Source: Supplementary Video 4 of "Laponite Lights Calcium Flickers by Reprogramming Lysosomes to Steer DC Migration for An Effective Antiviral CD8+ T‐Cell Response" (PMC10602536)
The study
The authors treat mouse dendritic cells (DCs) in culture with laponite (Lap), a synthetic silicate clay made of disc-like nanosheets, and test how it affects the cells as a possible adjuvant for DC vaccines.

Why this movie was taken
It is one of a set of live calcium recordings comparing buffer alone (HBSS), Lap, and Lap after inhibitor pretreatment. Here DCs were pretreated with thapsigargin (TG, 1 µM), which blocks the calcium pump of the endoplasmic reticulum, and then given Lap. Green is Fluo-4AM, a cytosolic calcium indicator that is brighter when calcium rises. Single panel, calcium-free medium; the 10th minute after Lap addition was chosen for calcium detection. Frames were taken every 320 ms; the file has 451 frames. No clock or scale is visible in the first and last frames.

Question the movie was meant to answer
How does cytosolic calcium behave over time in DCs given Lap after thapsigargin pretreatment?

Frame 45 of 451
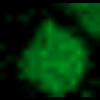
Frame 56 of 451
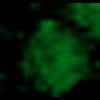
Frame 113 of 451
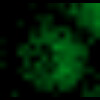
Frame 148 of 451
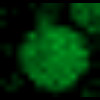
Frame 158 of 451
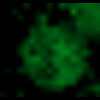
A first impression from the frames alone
Six broad calcium pulses persist after thapsigargin in calcium-free medium. The frames show six cell-wide Fluo-4 pulses, around frames 45-56, 148-158, 200-207, 294-306, 363-373 and 438-448. A fully drained ER with no calcium entry should not readily support this. Possible sources are incompletely blocked SERCA, an acidic store, mitochondrial recycling, or trace calcium. The background does not mention a chelator, so trace calcium could enter through store-operated channels that thapsigargin itself opens. Calcium carried on internalised laponite is a more speculative source. The movie cannot choose between these.

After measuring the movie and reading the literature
Clay-triggered calcium pulses continue despite thapsigargin
In the one thapsigargin-treated dendritic cell that can be fully seen, six strong whole-cell calcium pulses follow laponite, but the source paper already plots this cell and nothing shown proves that its endoplasmic reticulum store was empty.

What decides the mechanism is absent: no record here shows that thapsigargin emptied the ER, and the files allow no EGTA or bafilomycin test. What can be said concerns one cell.

That cell brightens throughout its body six times in 144 s, near frames 47, 150, 201, 296, 366 and 440, each time about doubling its resting Fluo-4 signal for about 3 s. The rise is nearly synchronous across the cell. The corner of the only neighbour and the empty background stay quiet, and no frame is duplicated or saturated. The cell drifts and fades, and the absolute rise falls by about a quarter, but the ratio to baseline holds.

In the sister movies, one cell each, laponite alone gives seven full pulses plus a truncated one; buffer and BAPTA-AM+laponite give none. This fits a laponite-triggered calcium signal, though BAPTA-AM cannot say where the calcium comes from. The normalised pulse is much alike with and without thapsigargin. Against sameness, the treated cell's pulses are about half as large in my measurement, slightly slower to fall and further apart; display scaling and cell-to-cell variation could explain this. The paper's own traces also differ in shape, with broad damped pulses in Figure S15.

None of this is new. The paper states that transients survive thapsigargin, reports them in roughly 80% of 130 cells, and plots this very cell in Figure 3e. My peak times fit that trace within a pixel, and the figure includes an earlier pulse that the movie omits. The authors infer a lysosomal source and admit that release and refilling are unresolved.

The reader's caution about mechanism is fair: I found no chelator, pretreatment time or proof of ER depletion in the passages read. My preferred account, an untested inference at about 40%, is an ordinary ER-type oscillator surviving incomplete SERCA block. Against it, the same dose for 15 minutes sufficed in HEK cells. A lysosomal store (about 25%) has indirect support from PEG-laponite and N-acetylcysteine, which implicate radicals rather than a store; the GPN comparison is disputed. Trace entry, Golgi, mitochondria and clay-borne calcium remain untested.

The mean interval, 25 s with thapsigargin against 16 s without, differs from the text's 30 s. With one cell each, and p rising from 0.03 to 0.05 when the figure's extra pulses are added, it is a lead only. Interest is low because the finding is the paper's own.

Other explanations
1) Acidic/lysosomal store, the authors' view (about 25%). For: Lap is in lysosomes and raises their membrane permeability; PEG-Lap or NAC removes most pulses. Against: those tests implicate radicals, not a store; no bafilomycin; the authors concede release and filling are uncertain; their GPN analogy is disputed (against; for acidic release). 2) Trace calcium entering through store-operated channels (about 15%). For: no EGTA found in the Methods, and the HBSS that covers the cells is not separately specified as Ca-free. Against: text says Ca-free medium was used. 3) TG-insensitive Golgi pump or mitochondrial recycling (about 15%): organelles named in a review; untested. 4) Calcium carried by laponite (under 5%): untested. 5) Lamp, focus, motion or splice artefact (about 1%): spoken against by the quiet neighbour corner and background and continuous frames. The silent BAPTA-AM cell supports real calcium but cannot name its source.

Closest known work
PMC10602536 (source, opened; nearest): same cell, same result, lysosomal reading. Left as new: only the interval and pulse-shape measurements in one cell per condition, and the noted missing controls. PMC6382017 (opened): GPN signals in HEK cells in Ca-free medium abolished by TG; different cell and stimulus. PMC7972315 (opened): defends GPN acting on acidic stores in fibroblasts; TG only partly blocks a TPC2 agonist in HeLa cells. PMC5021255 (opened): review; ER/cytosol exchange is the classical oscillator, Golgi, mitochondria and acidic organelles contribute. PMC10938921 (opened): calcium-bearing nanoparticles raise DC calcium for hours; they carry calcium, and no pulses were found in the passages read. PMC4653679 (abstract only): mitochondria can replace plasma-membrane exchange in mesothelial oscillations.

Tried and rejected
Duplicated or spliced frames, saturation, background flashes, neighbour co-variation: none found. Wave start site: no consistent origin at this sampling. Markedly slower decay as a sign of SERCA block: only about 0.2 s. TG amplitude about half of Lap (1.0 against 2.2 dF/F): goes against an identical-pulse reading, but not relied on, because display scaling and clipped black background differ and Fig 3e draws both at similar height. Pulse shape as a fixed signature: weakened by Fig S15, where the Lap example has broad, damped pulses on a raised baseline, unlike the Lap movie. Exponential fit of the last pulse failed and is not used.

